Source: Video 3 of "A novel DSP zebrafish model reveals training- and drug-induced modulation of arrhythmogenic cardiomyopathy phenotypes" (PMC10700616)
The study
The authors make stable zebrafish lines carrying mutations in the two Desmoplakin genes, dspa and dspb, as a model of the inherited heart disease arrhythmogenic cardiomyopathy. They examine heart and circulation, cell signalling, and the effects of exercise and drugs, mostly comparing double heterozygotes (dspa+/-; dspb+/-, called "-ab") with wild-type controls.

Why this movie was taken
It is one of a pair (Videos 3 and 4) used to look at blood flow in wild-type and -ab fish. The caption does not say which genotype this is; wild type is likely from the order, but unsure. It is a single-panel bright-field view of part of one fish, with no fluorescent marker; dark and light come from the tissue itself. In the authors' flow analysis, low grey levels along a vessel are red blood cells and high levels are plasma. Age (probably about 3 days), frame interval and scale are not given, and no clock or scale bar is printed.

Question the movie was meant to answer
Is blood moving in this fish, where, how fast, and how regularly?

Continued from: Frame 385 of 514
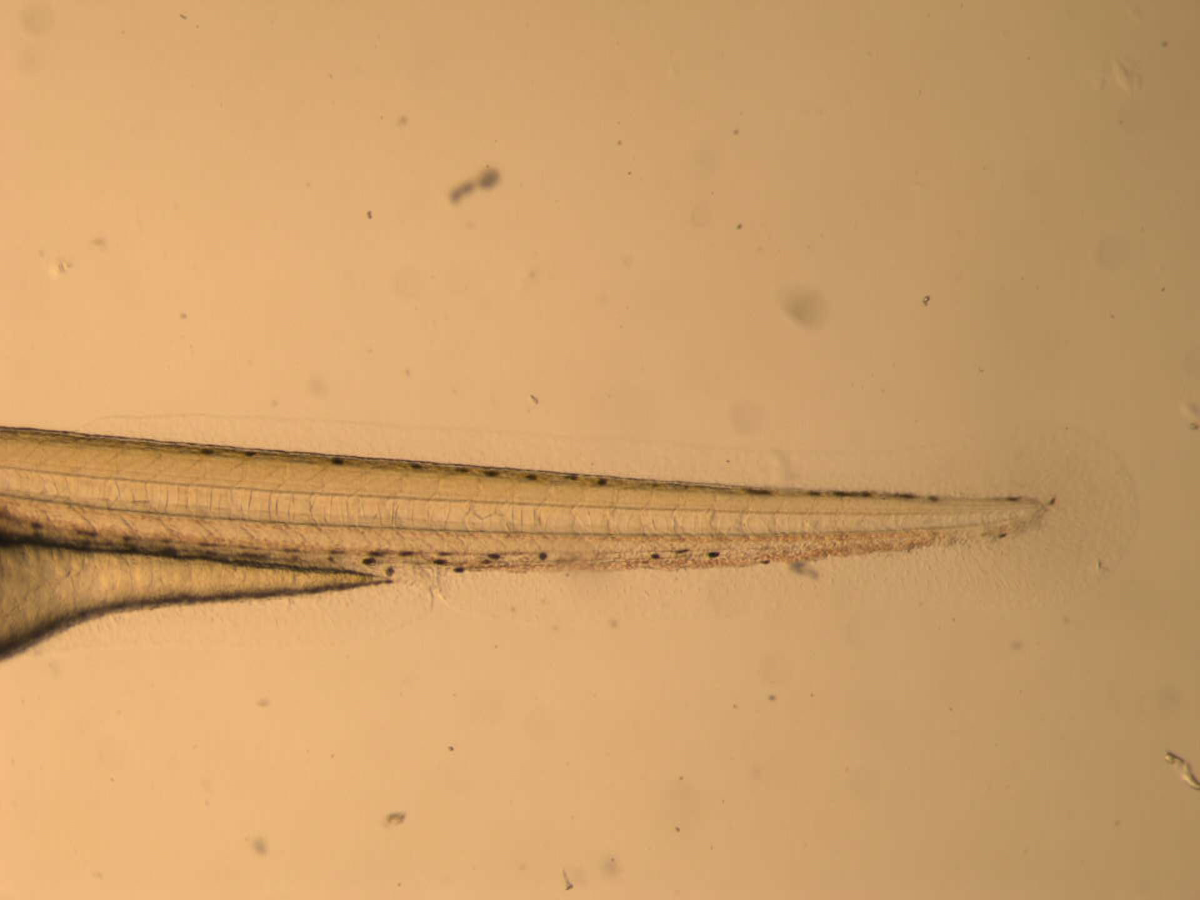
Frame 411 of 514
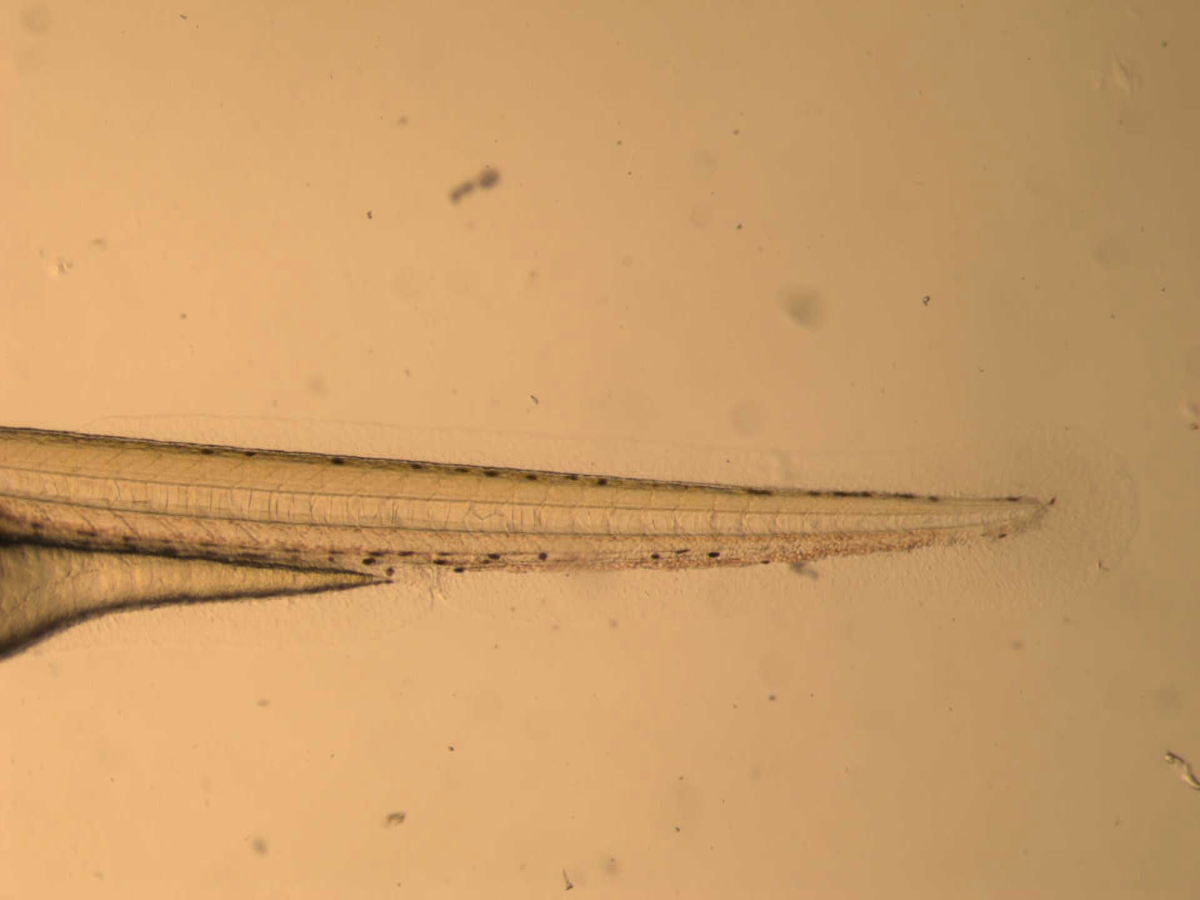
Three beats pass with the same division of traffic: tailward surges beneath the notochord and steady headward return below. The band above the yolk extension holds both vessels and fixed tissue. The oblique somite boundaries and melanophores that cross it do not move, so ventral muscle and pigment overlie the streams, and the gut and pronephric ducts probably add to the still background.

The fixed texture masks the cells to the eye but does not stop them being followed, because everything that moves runs along two narrow tracks. The dorsal track is the aorta. The ventral track is wider and is the posterior cardinal vein; its steadier stream keeps its pattern from picture to picture, so individual clusters can be tracked there more easily than in the fast upstream aorta. The axial muscle stays at rest, and genotype remains open.

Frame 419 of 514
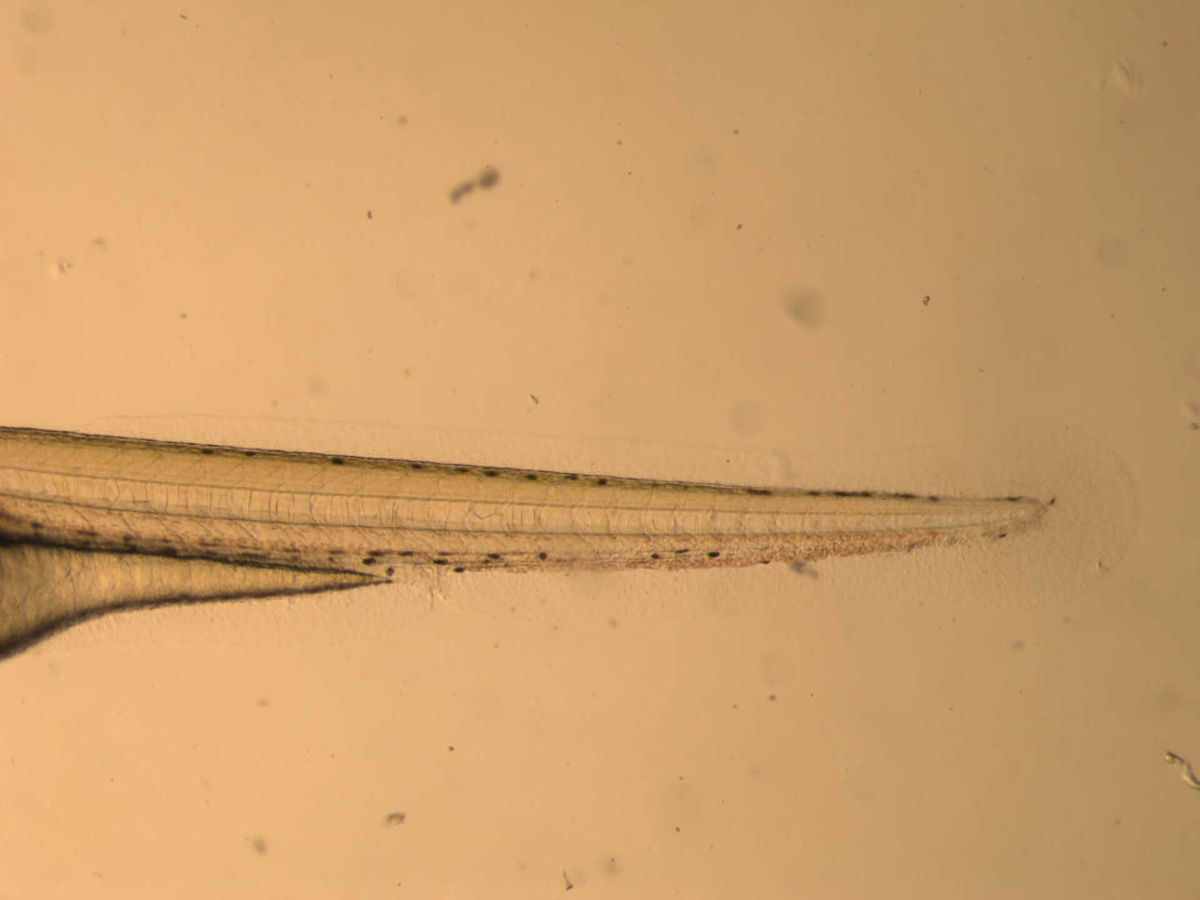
One beat passes. The caudal artery is in its slow phase at the start, its red cells then surge tailward at about half a somite per picture step, and they begin to slow before the end. Venous cells move headward at about 0.6 somite per step throughout. The pulse is therefore an arterial event that has largely died out by the time blood returns over the yolk extension.

Blood in this fish is densely packed, but not so densely that movement is hidden. Clusters and thin gaps still alternate along the artery, and it is this mixture of red cells and plasma that the authors' grey-level method needs. Cells are hardest to follow during the fastest upstream flow, when they travel about a somite between pictures, so peak speed is less certain than diastolic speed. The somite boundaries hold still, and genotype remains open.

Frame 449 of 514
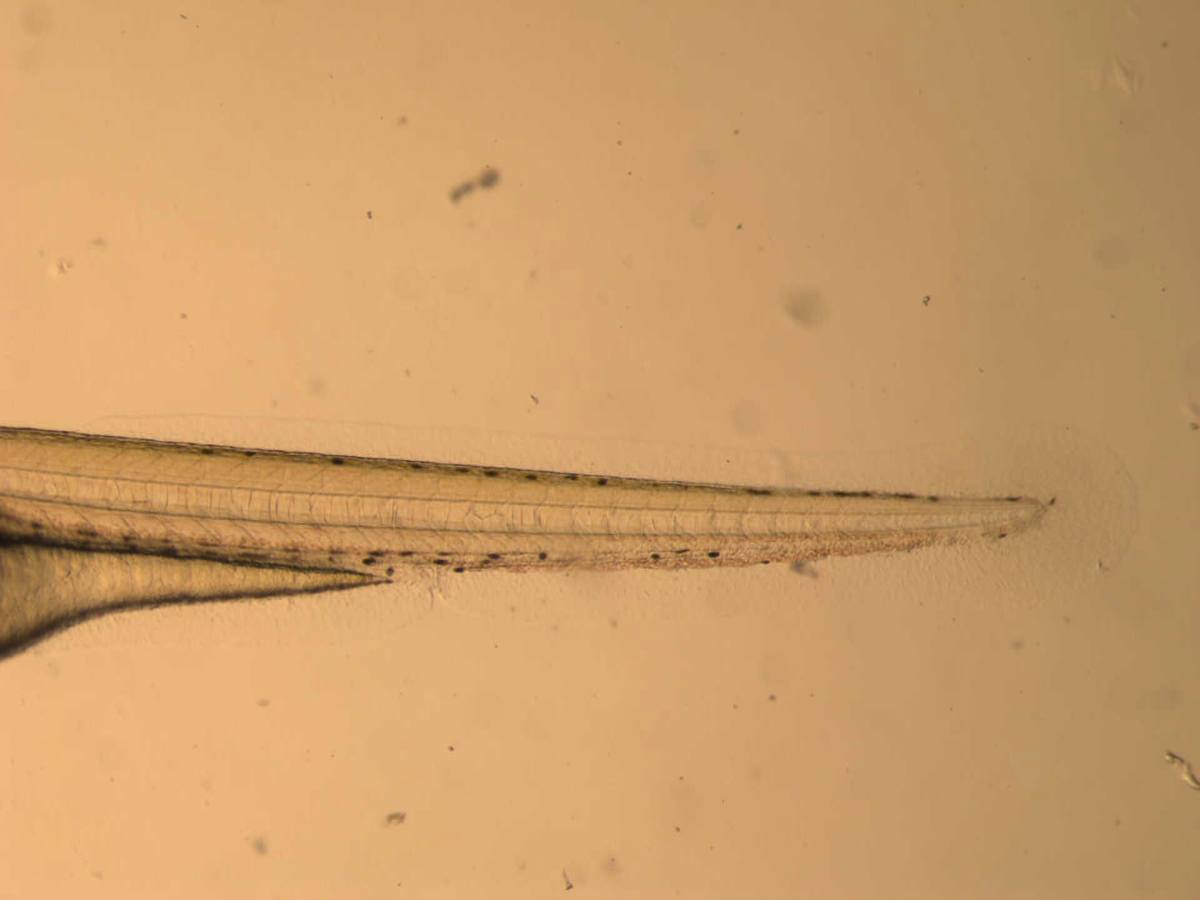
Between three and four beats pass, and the heart's rhythm has stayed regular. Arterial slow phases still fall where the earlier spacing of about eight frames predicts, with no lasting shift. A pause that reset the heartbeat would have moved all later beats out of step, so no such pause is evident so far. A single early beat followed by a compensating delay could still be missed, because each beat is covered by only about four pictures.

This bears on the fault that weakened desmosomal coupling might cause. Rhythm can be read from the changing speed of the red cells even though the vessels stay equally full. The plexus changes in crispness and redness as different cells pass, without a step in supply. Venous return continues headward in every picture. The axial muscle is still at rest, and a regular beat over so short a time does not exclude -ab.

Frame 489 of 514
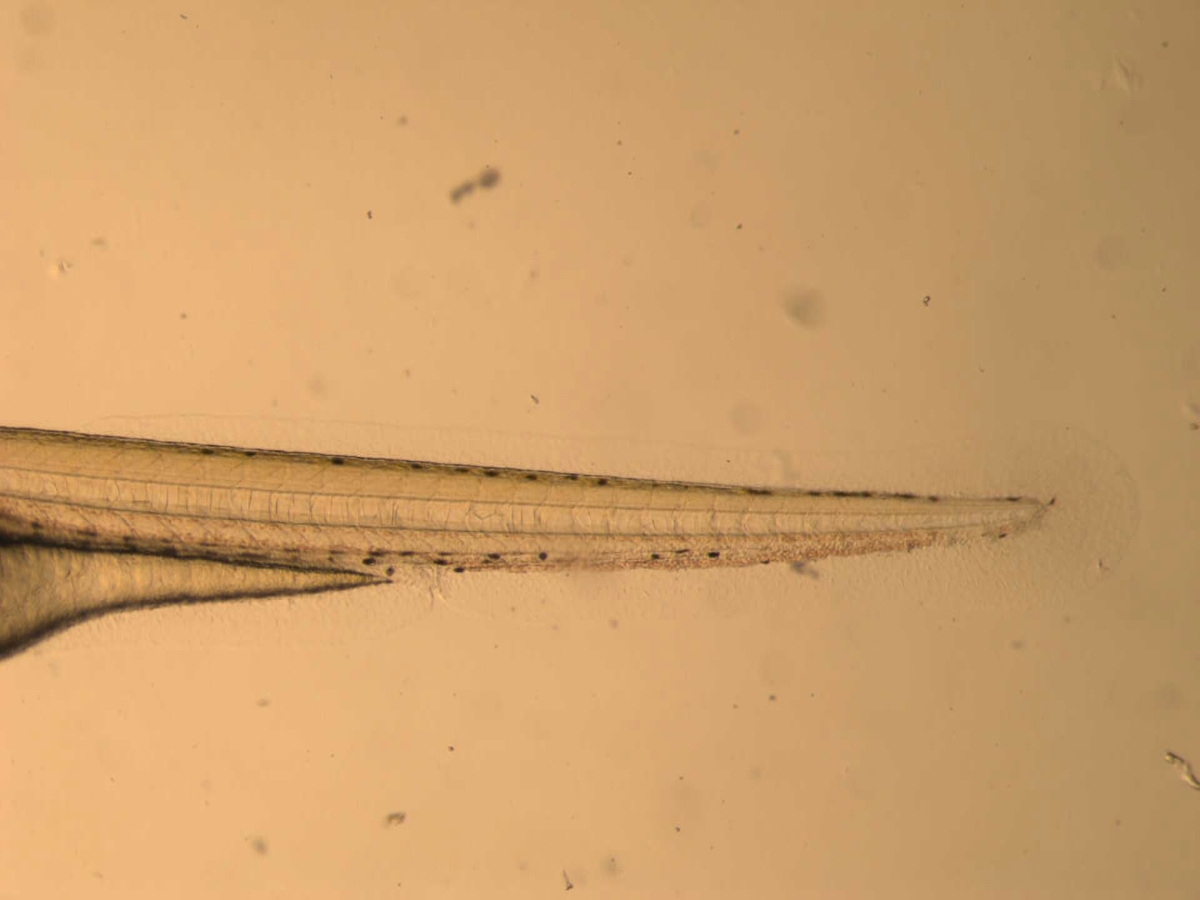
Nearly five beats pass with no change in the pattern of flow. Arterial cells surge tailward and slow, intersegmental vessels carry cells across the muscle, and the plexus and vein return them headward. The system is in a steady state, with cardiac output and venous return matched.

The somite boundaries and notochord cells again hold position, so the axial muscle is still at rest. If that stillness comes from tricaine, the usual anaesthetic for zebrafish larvae, it matters for interpretation: tricaine is thought to block voltage-gated sodium channels, with a preference for neural ones (PMC4121177), and high doses can slow the heart. Desmosomal defects have been linked to reduced sodium current in other models, so a -ab heart might be more sensitive, though that is a guess. A flow difference between genotypes would need matched anaesthesia to be read as a Desmoplakin effect. Genotype remains open.

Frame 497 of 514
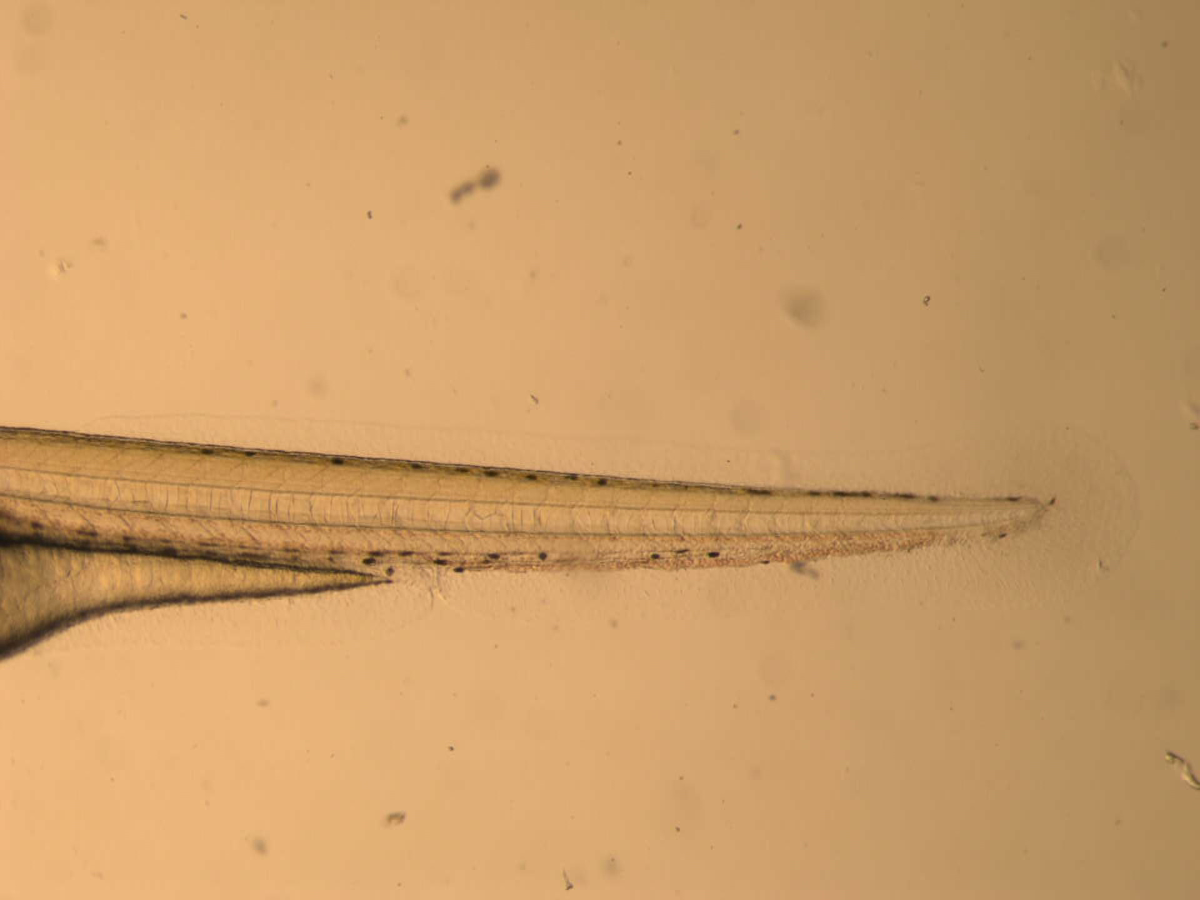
One more beat runs through the tail. Caudal arterial cells move slowly tailward, then surge at about 0.6 somite per picture step and slow to about 0.4, while venous cells return headward at slightly more than their resting pace after the surge. The beat has the same sequence as before: arterial rise first, small venous rise second.

Even a -ab fish might look this steady. Double heterozygotes keep one working copy of each Desmoplakin gene, and in a separate zebrafish line, larvae heterozygous for dspb alone had a normal heart rate, whereas homozygotes had a faster one (PMC13269591). In people with arrhythmogenic cardiomyopathy, exercise often brings out the disease, which is probably why the authors also test it. The somite boundaries hold position, so this fish is at rest and its cardiac reserve is not being tested. Genotype remains open.

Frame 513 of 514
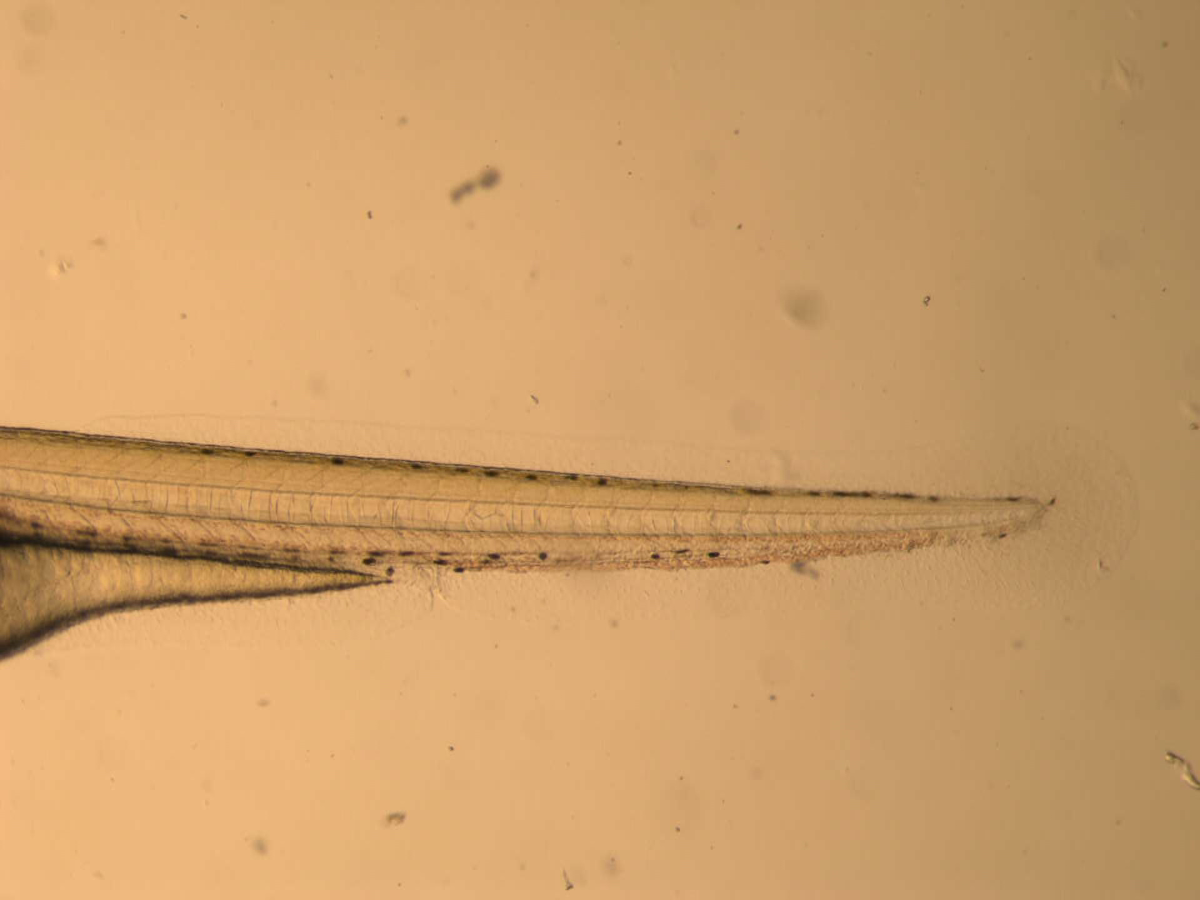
The circulation ends the movie running as it began. Over these sixteen frames two further surges drive red cells tailward through the caudal artery, rising from about a quarter to more than half a somite per picture step, and venous cells return headward without a pause. The somite boundaries and notochord cells hold position.

Taken together, the notes describe a complete working loop: aorta and caudal artery, a turn near the tail tip, the ventral plexus and posterior cardinal vein, with side loops through the intersegmental vessels and a headward stream over the yolk. About 61 beats pass at regular intervals of about 8.4 frames, with no lasting change of phase. Flow never reverses for long in the artery and never stops in the vein as far as the cells can be followed. There is no collapse, haemorrhage or congestion. Absolute speed needs a frame interval and a scale, and genotype cannot be inferred from one fish at rest.

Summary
The larval tail is a working vascular loop driven by a heart out of view. From frame 1 to frame 513, red cells run tailward in the dorsal aorta and caudal artery beneath the notochord, turn ventrally short of the notochord tip, and return headward through the caudal vein plexus and posterior cardinal vein. Intersegmental vessels form side loops: in the tail, neighbours alternately carry cells dorsally and ventrally. A small vessel on the yolk flank, probably the subintestinal vein, also flows headward. Arterial cells surge about every 8.4 frames, clearly for example in frames 271 to 285 and 373 to 385, and keep moving forward between surges. Venous cells move almost steadily, with a small rise after each arterial surge, because the branching bed damps the pulse. Redness and grain fluctuate as cells pass, without a lasting trend. Nothing drains, congests or bleeds, and the axial muscle stays still, so cardiac pumping alone moves the blood. Granular tissue between artery and vein does not move and is probably haematopoietic stroma with lodged cells.

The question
The movie answers yes: blood is moving, in artery, plexus, vein, intersegmental vessels and over the yolk. In relative terms, cells near the tail tip move about a fifth of a somite per new picture (about two frames) between beats and more than half a somite during a surge; upstream in the artery the surge is about one somite, less certainly. The vein over the yolk moves about 0.6 somite per picture. The artery slows toward the tip, in keeping with the reported tailward fall in wall shear stress (PMC9251365). The beat is regular: about 61 beats, with no lasting shift in phase, although one early beat with a compensating pause could be missed. At 25 to 30 frames a second the rate would be about 180 to 215 beats a minute, near published larval means (PMC9251365), but the true interval and scale are not given, so absolute speed and rate stay open. The file repeats pictures (206 distinct ones in 514 frames), which limits detail within a beat. Genotype cannot be inferred.

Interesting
The companion movie (Video 4) shows a fish with far sparser blood: single red cells pass through the caudal artery with wide plasma gaps, at roughly a third of the pace seen here if both files play at the same rate, and its yolk extension is pinched. The contrast is clear but its cause is not: genotype, anaemia, stage or health could each explain it. Genotyped siblings filmed at a known rate, with red cell counts and heart rates, would separate these.

The artery's pulse falls roughly threefold in speed between surge and run-off near the tip, while the vein's varies by only about 12 percent and peaks later. The difference is well supported. If weakened cardiomyocyte coupling makes ejection uneven, the caudal artery should reveal it and the vein should hide it; simultaneous heart and tail imaging in -ab fish would test this.

The notochord has a small patch of irregular cell boundaries a little behind the cloaca, present from frame 1 to frame 513. Vacuolated cells may be misaligned or locally damaged there, or this may be normal variation. Confidence is low; confocal imaging of membrane-labelled siblings would show whether it recurs and whether it depends on genotype.

